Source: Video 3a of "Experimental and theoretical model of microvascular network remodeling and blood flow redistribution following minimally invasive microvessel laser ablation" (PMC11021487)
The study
The authors use a multiphoton laser to cut selected arteries and veins in the skin of living mice fitted with a dorsal skinfold window chamber, then follow blood flow and vessel diameters for up to 30 days, alongside a computer model of network flow.

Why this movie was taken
It shows ablation Region 3, where an artery-vein pair was cut, on day 6 after ablation. The mouse is an αSMA-DsRed/Tie2-GFP double transgenic (FVB). Most of the movie is intravital bright-field microscopy, with blood appearing red. Toward the end the view switches to the DsRed channel (smooth muscle cells) and, according to the supplement, then to GFP (Tie2-positive, endothelial cells); the last usable frame is in the red channel. Brown areas mark the ablation sites. Printed labels: A, artery; V, vein. Yellow and blue arrowheads mark artery segments of interest; the blue one is on the upper artery, distal from the ablation site. Single panel; no clock or scale bar is visible in the frames supplied, and the frame interval is not stated.

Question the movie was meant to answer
Six days after the cut, is blood moving in the arteries and veins around the ablation site, along which paths and in which direction?

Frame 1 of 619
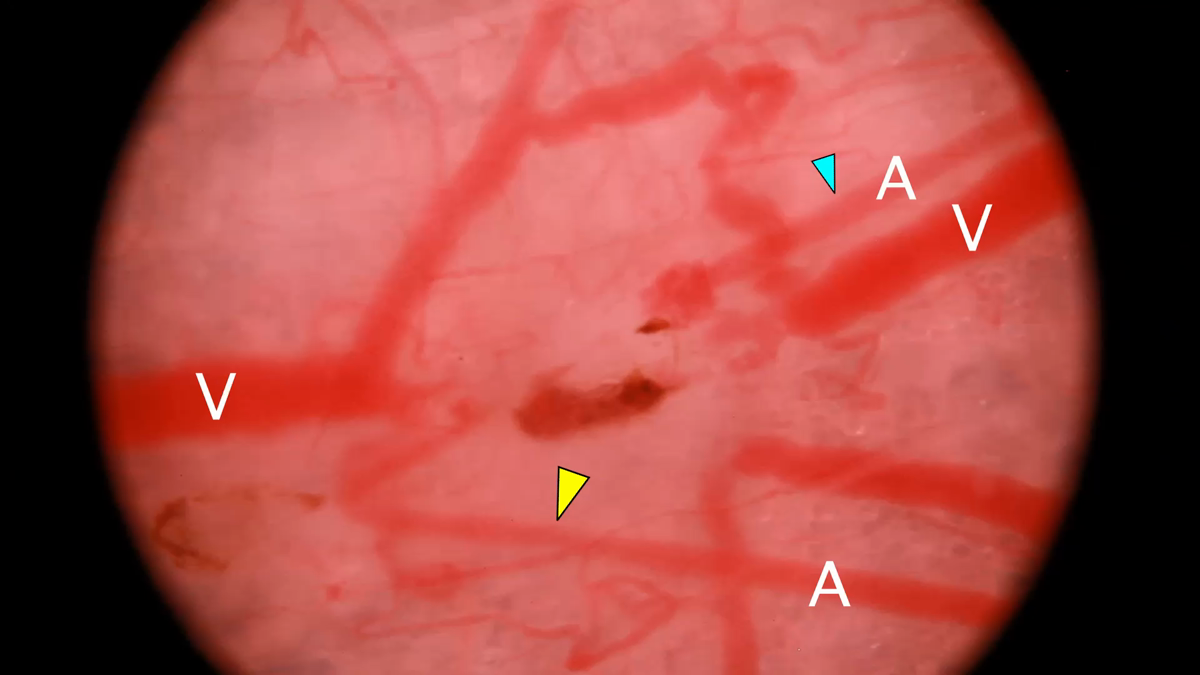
This is the microcirculation of living mouse skin, where arteries wrapped in contractile smooth muscle feed capillaries, and wider, thinner-walled veins drain them. Haemoglobin in the red cells makes the contrast, so we see columns of blood rather than vessel walls. Arteries and veins often run in pairs and are cross-linked by side branches. When a main vessel is cut, pressure differences can drive blood through these links, sometimes backwards. In arterial beds elsewhere, the raised wall shear then widens pre-existing collaterals (PMC6940760).

Six days after the cut, the artery-vein pair is still interrupted: brown, probably coagulated blood and heat-damaged tissue lies in the gap, and the right-hand vein ends bluntly beside it. A second brown patch, also an ablation site, lies below the left vein and reaches almost to the lower artery's bend; it may mark where an artery that once supplied this bend was cut. The upper artery (blue arrowhead) fades toward the gap, near an irregular pool or tuft of blood that could be leaked blood or new, disorganised vessels. The left vein stays filled and connects through a large side branch to a thick, twisting vessel that reaches back toward the right vein's stump, a likely venous detour. The lower artery (yellow arrowhead) is filled past the injury and bends toward the left side of the gap.

Filled vessels need not be flowing, so direction and perfusion await the moving red cells.

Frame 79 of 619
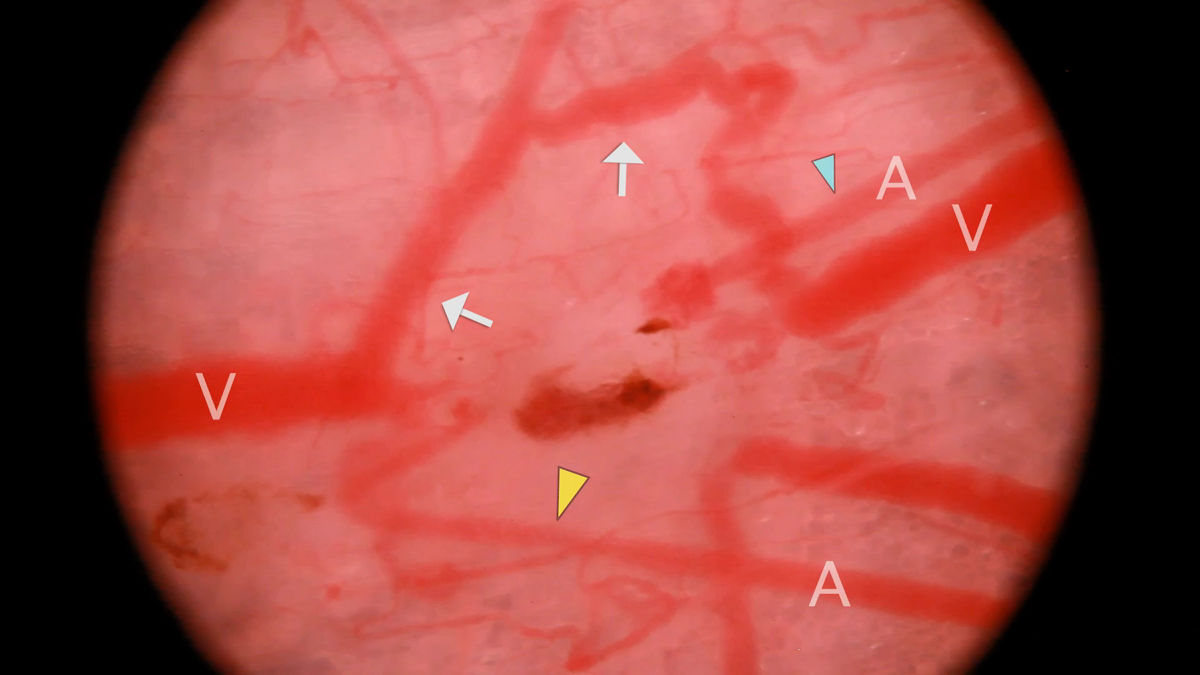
Blood is already moving through the filled paths. Pale and dark texture in the lower artery travels from its outer, uninjured end toward the bend, then turns into the short limb and runs on toward the scar. This makes the lower artery a supply route to the left side of the cut, not a column of trapped blood.

On the venous side, texture along the left vein's lower margin drifts away from the injury. A stream from the trunk beyond the field enters the point where the twisting vessel meets the large side branch, heading into that branch. Together they suggest that the side branch drains toward the left vein. The added arrows mark the side branch and the twisting vessel crosswise, so they identify segments rather than flow direction.

The vessels hold their layout and calibre, which fits remodeling that takes days. In other vascular beds, vessels that take on extra flow or pressure can widen, lengthen and buckle into bends, which may explain the twisting shape, although it could have been tortuous before the cut. Thin, blood-filled microvessels also cross the tissue between the side branch and the injury, so the tissue beside the scar is not devoid of vessels. The right vein itself cannot yet be read.

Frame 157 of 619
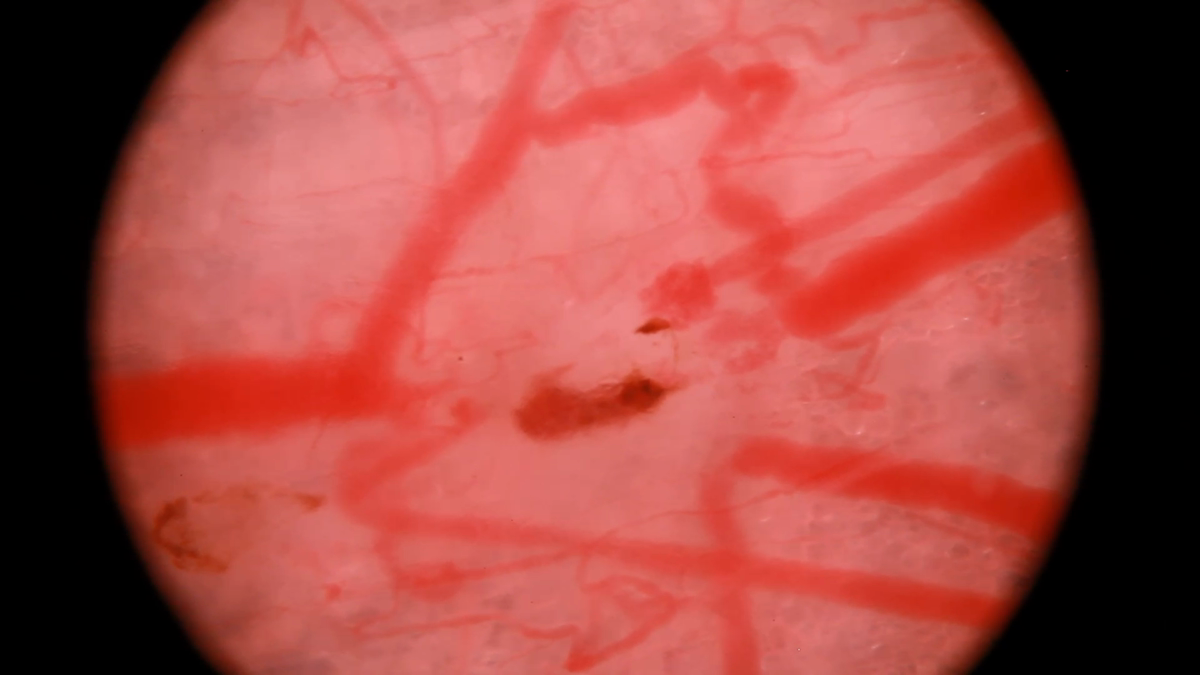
The lower artery keeps feeding the short limb: its blood texture again travels toward the bend and then along the limb toward the scar, without pausing or turning back. The left vein's lower margin and the trunk entering its side branch also keep their direction, so the flow pattern is steady. The cut vessels stay interrupted, and no column of blood widens, empties or bridges the gap. Only the labels fade away.

The unobstructed view refines one earlier reading: the upper artery does not simply fade out but appears to run up to the irregular tuft beside the scar. The tuft keeps its lumpy outline, which argues against active bleeding, though it could be old trapped blood as well as a knot of new vessels. The twisting vein crosses this artery, and the blood looks denser where they overlap, as expected if two columns lie at different depths. Just beyond, it comes close to the right vein's stump, supporting a venous detour without proving from shape alone that the two lumens join.

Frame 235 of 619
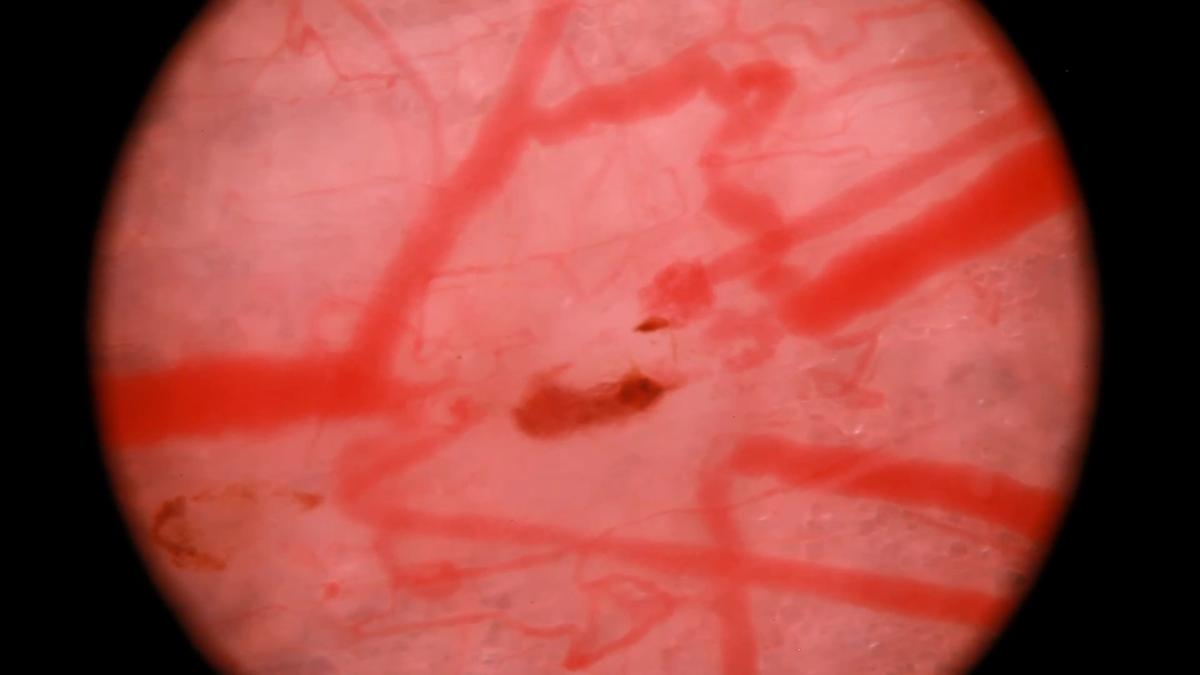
The right vein is now seen to flow toward its cut end. Texture in its blood moves from the outer skin toward the stump, slowly along the walls and faster inside, as expected for laminar flow. Blood cannot keep running into a closed end, so the stump must have an outlet; the twisting vessel beside it is the likeliest one.

The wide vessel running beside the lower artery, probably a vein, carries blood the other way, away from the scar. Paler and darker streaks lie within it. In small veins generally, blood from different tributaries travels in parallel streams that mix slowly, so differences in red-cell density or oxygenation can persist as streaks. A thin vessel meeting this vein accounts for the clearest pale band, but the finer texture does travel along the vein, so focus changes alone cannot explain it.

No cut vessel reconnects, and no calibre change stands out beyond a slight tissue shift. The stump stays rounded and filled and the tuft keeps its outline, so nothing here suggests fresh bleeding.

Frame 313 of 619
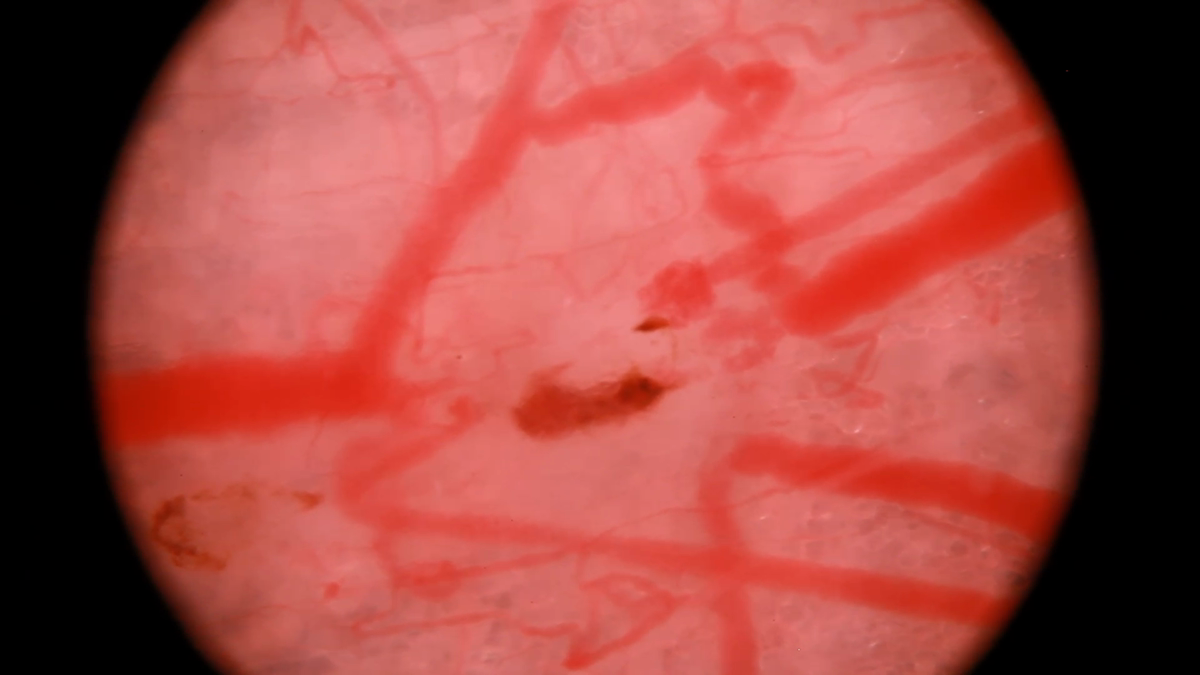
The venous detour is carrying blood around the cut. Blood still runs toward the right vein's stump, texture along the margins of the twisting vessel's far part moves toward the left vein's side branch, and the left vein carries blood on, away from the injury. The fast, dense core of the twisting vessel and its tightest bends cannot be tracked, so the path through them is inferred from this matching inflow and outflow. A steadily filled detour here therefore reflects continuous drainage, not stagnant blood.

In the vein beside the lower artery, fine texture keeps moving away from the scar while the clearest pale band stays in one place, in line with the thin vessel that meets the vein there. That vessel may simply cross the vein, or it could be a tributary delivering paler blood, since a laminar stream can hold its position while its cells move.

The network did not visibly remodel or reconnect: the right vein's stump stays rounded and filled, and the tuft keeps its lumpy outline.

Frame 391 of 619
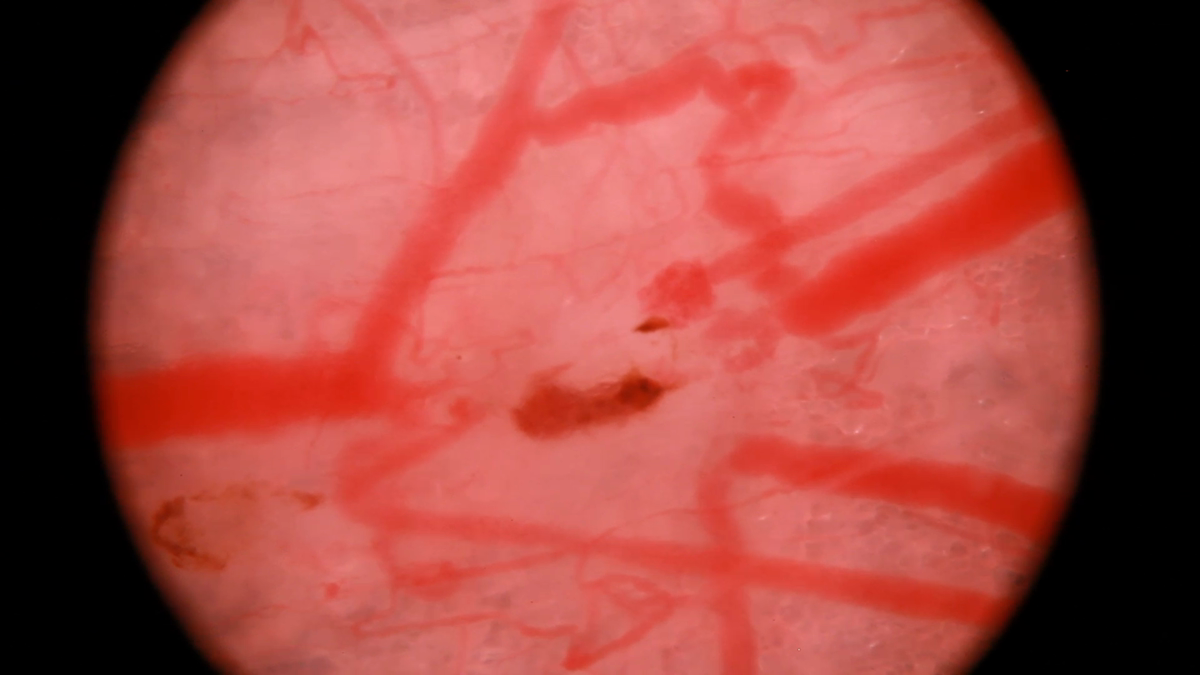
The upper artery appears stagnant beyond the cut. It stays full of blood, yet no texture travels along its lumen, while blood in the neighbouring right vein runs toward the injury and the lower artery keeps streaming toward its bend. An artery cut off from its supply, with little pressure difference between its ends, would behave this way; a very slow or very even stream could still escape notice.

The lower artery moves its blood about one vessel width every ten frames in its wide part, and faster in the narrower part near the bend. Its width stays constant to within a few percent. Small arteries elsewhere can contract rhythmically through their smooth muscle, but no such vasomotion shows here, although the recording may be too short to catch it.

The vein beside the lower artery continues to drain away from the scar, and its pale band stays where the thin vessel meets it. The scar still separates the cut artery from its continuation, and the venous detour keeps its bends and calibre.

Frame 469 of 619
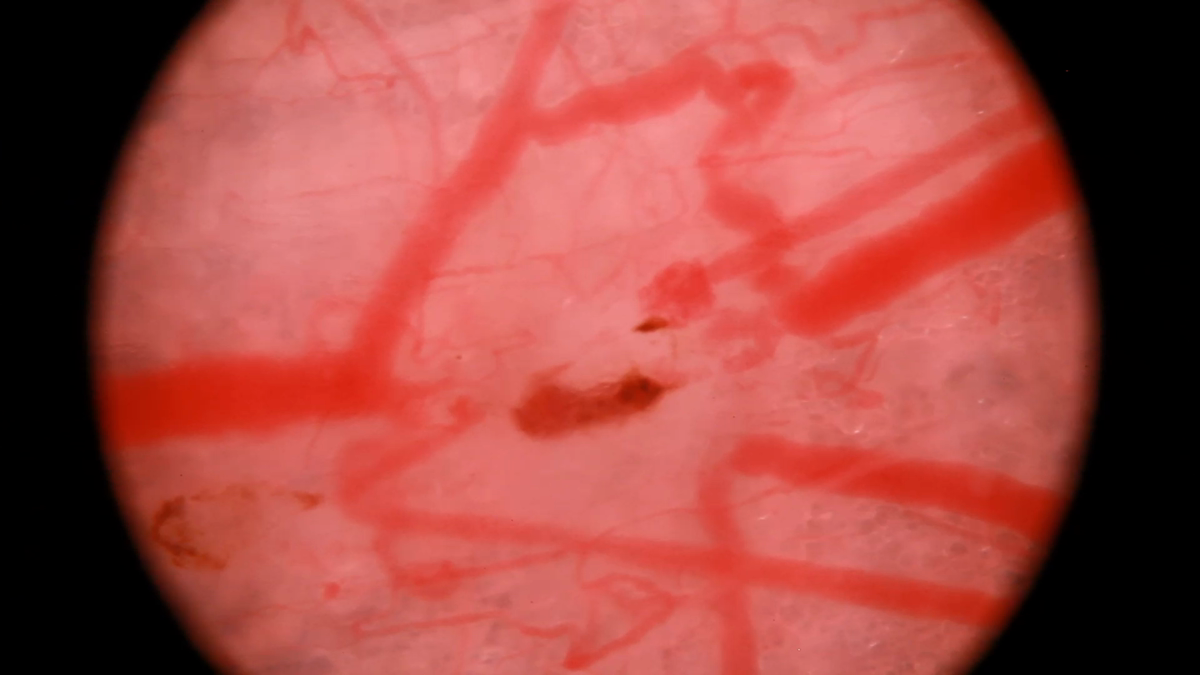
The cut leaves two arterial ends that now behave differently. Left of the scar, the lower artery turns back into a short limb that points toward the gap, and blood runs along it into a small, blood-filled knot. There the moving texture curls round, and in the short, faint extension beside it blood moves back toward the left vein. The limb is therefore probably the other stump of the cut artery, refilled by the lower artery, and the knot is probably a perfused loop that passes its blood on to the vein, rather than trapped blood. The link between knot and extension is too faint to follow.

Opposite it, the upper artery and its tuft show no such movement, and no filled vessel visibly joins the two ends. That tuft could still be trapped blood or loops with little flow.

The large paths are unchanged: the right vein flows toward its stump, and the vein beside the lower artery flows away from the scar. This agrees with the slant of its pale band, although a thin vessel merely crossing it would look alike. No vessel reconnects or changes calibre.

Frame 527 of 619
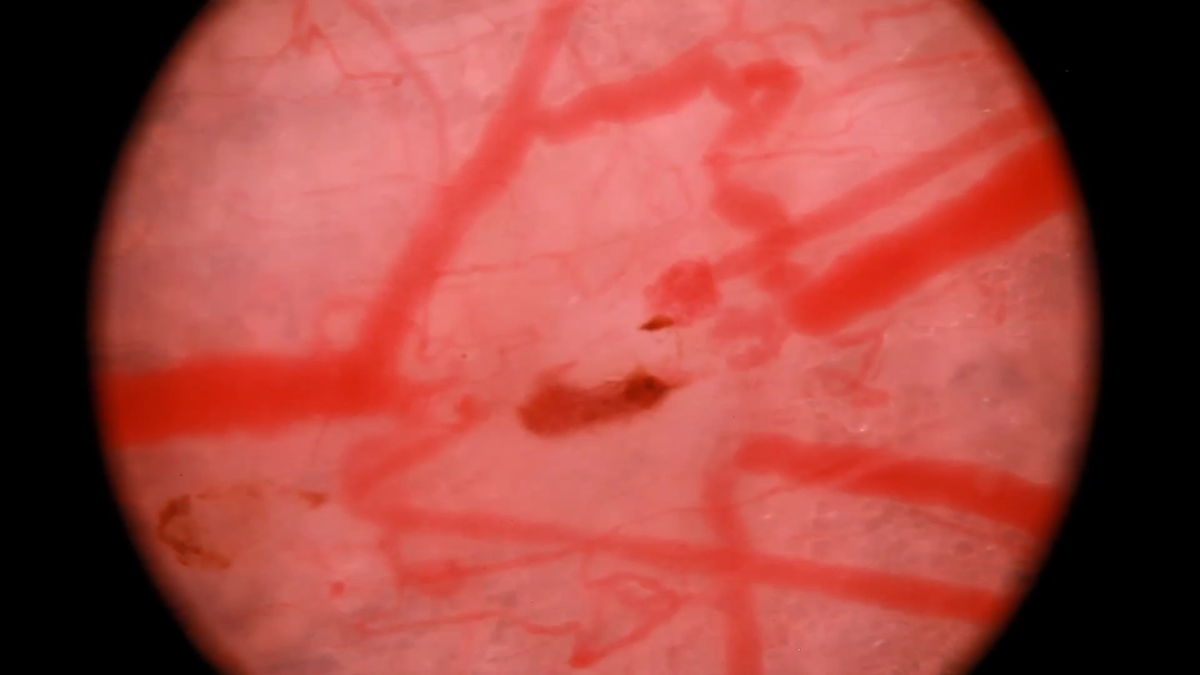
Blood keeps moving along the same paths while the network neither remodels nor reconnects. The lower artery streams toward its bend and into the short limb, the trunk from beyond the field pours into the side branch, and the left vein's margins carry blood away from the injury. The vessels and scar shift back and forth together by a small fraction of a vessel width, so the tissue moved, perhaps with breathing, or the stage did; this is not vessel growth or contraction.

The left vein's wide column turns into the side branch, its main remaining connection, while only a faint, short extension points on toward the scar. It may lie along the vein's original course, but it is not simply a shut-off end, because blood was moving through it toward the vein earlier in the recording.

Across the gap, a paler, ring-like tuft lies between the upper artery's tuft and the right vein's stump. It could be new vessel loops or leaked blood. It keeps a steady outline and shows no travelling texture, so if it is a loop, little blood appears to pass through it.

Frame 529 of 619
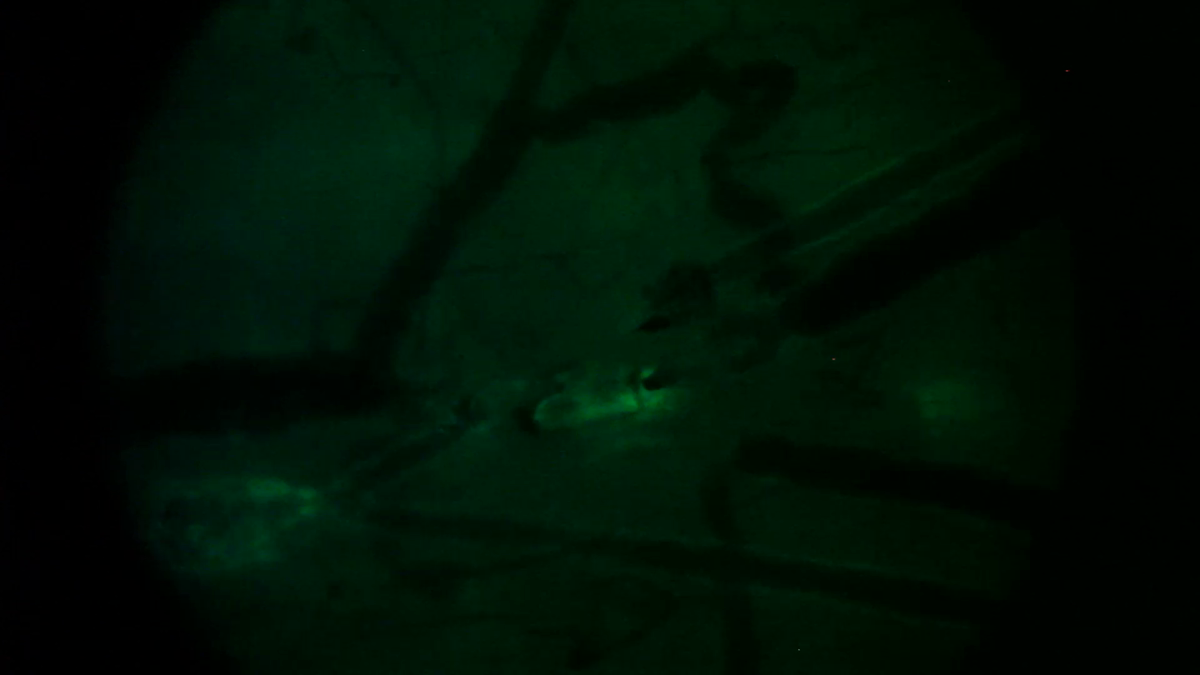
The recording has switched from blood absorption to fluorescence, apparently the Tie2-GFP view, so this change reports walls and tissue rather than a new event in the network. Blood now appears dark because haemoglobin absorbs light, and the same interrupted vessels and detour remain.

Thin bright lines flank the upper artery and, more weakly, the lower artery, as expected for endothelium seen edge-on, though wall collagen or elastin could add autofluorescence. The veins and twisting detour lack clear outlines, probably because their thinner walls and wide blood columns give less signal. The short limb left of the scar has bright borders too, strengthening its reading as the arterial stump.

The strongest signal lies in the scar and the other brown patch near the left vein. Heat-altered protein often autofluoresces, so this need not be regrowing endothelium; Tie2-expressing macrophages are another possibility. Faint strands near the tufts could be new endothelium, but no continuous bridge crosses the gap. Flow cannot be read here.

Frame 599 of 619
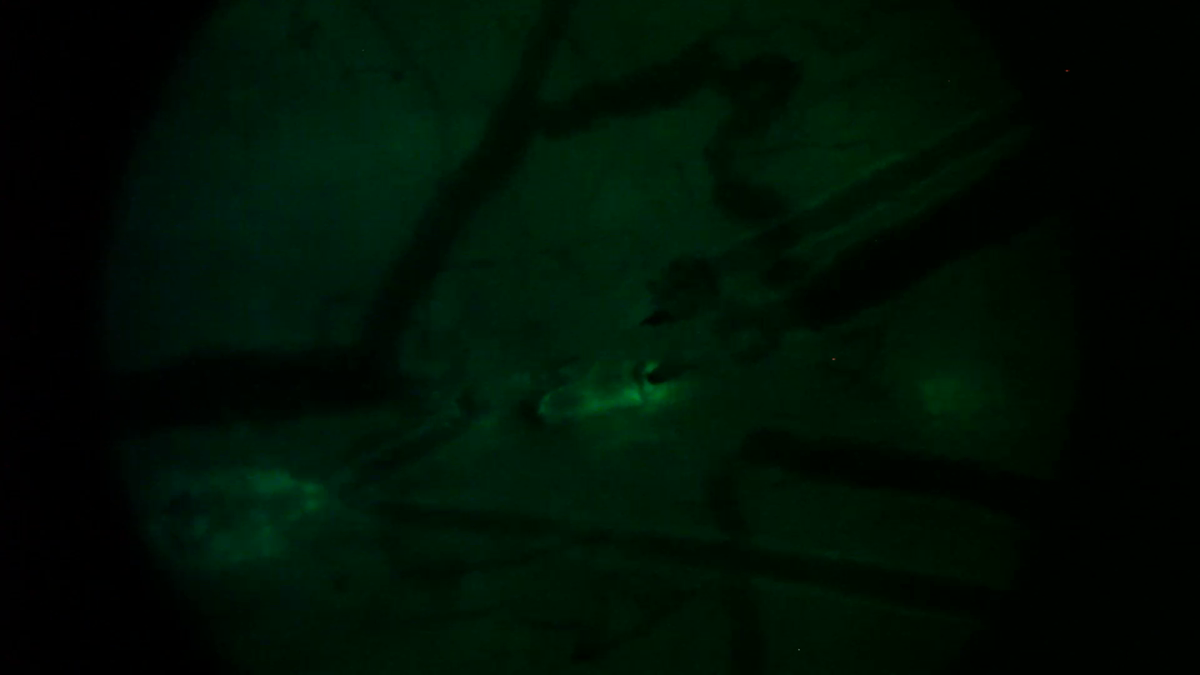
The network holds still again: the arterial ends, the right vein's stump and the venous detour keep their outlines and calibres through slight tissue shift and refocusing. The scar's strong signal is steady too, which fits autofluorescent heat-altered tissue as well as Tie2-expressing cells.

The steady view does sharpen the anatomy. Just past the upper artery, a short dark segment lies in line with the twisting detour, so the detour probably crosses the artery and continues toward the right vein. A narrow paler strip still separates it from the stump. Because blood was seen running into the stump and away through the far part of the detour, the lumens probably join out of the plane of focus, though the join itself is not visible.

The paler tuft keeps a dark rim of blood around a brighter centre, which leans toward a looped vessel over a solid pool of leaked blood, although a clot clearing from its middle could look similar. Neither tuft shows a clear endothelial outline, and no continuous vessel crosses the scar. This signal shows walls and blood columns, so it adds nothing about flow.

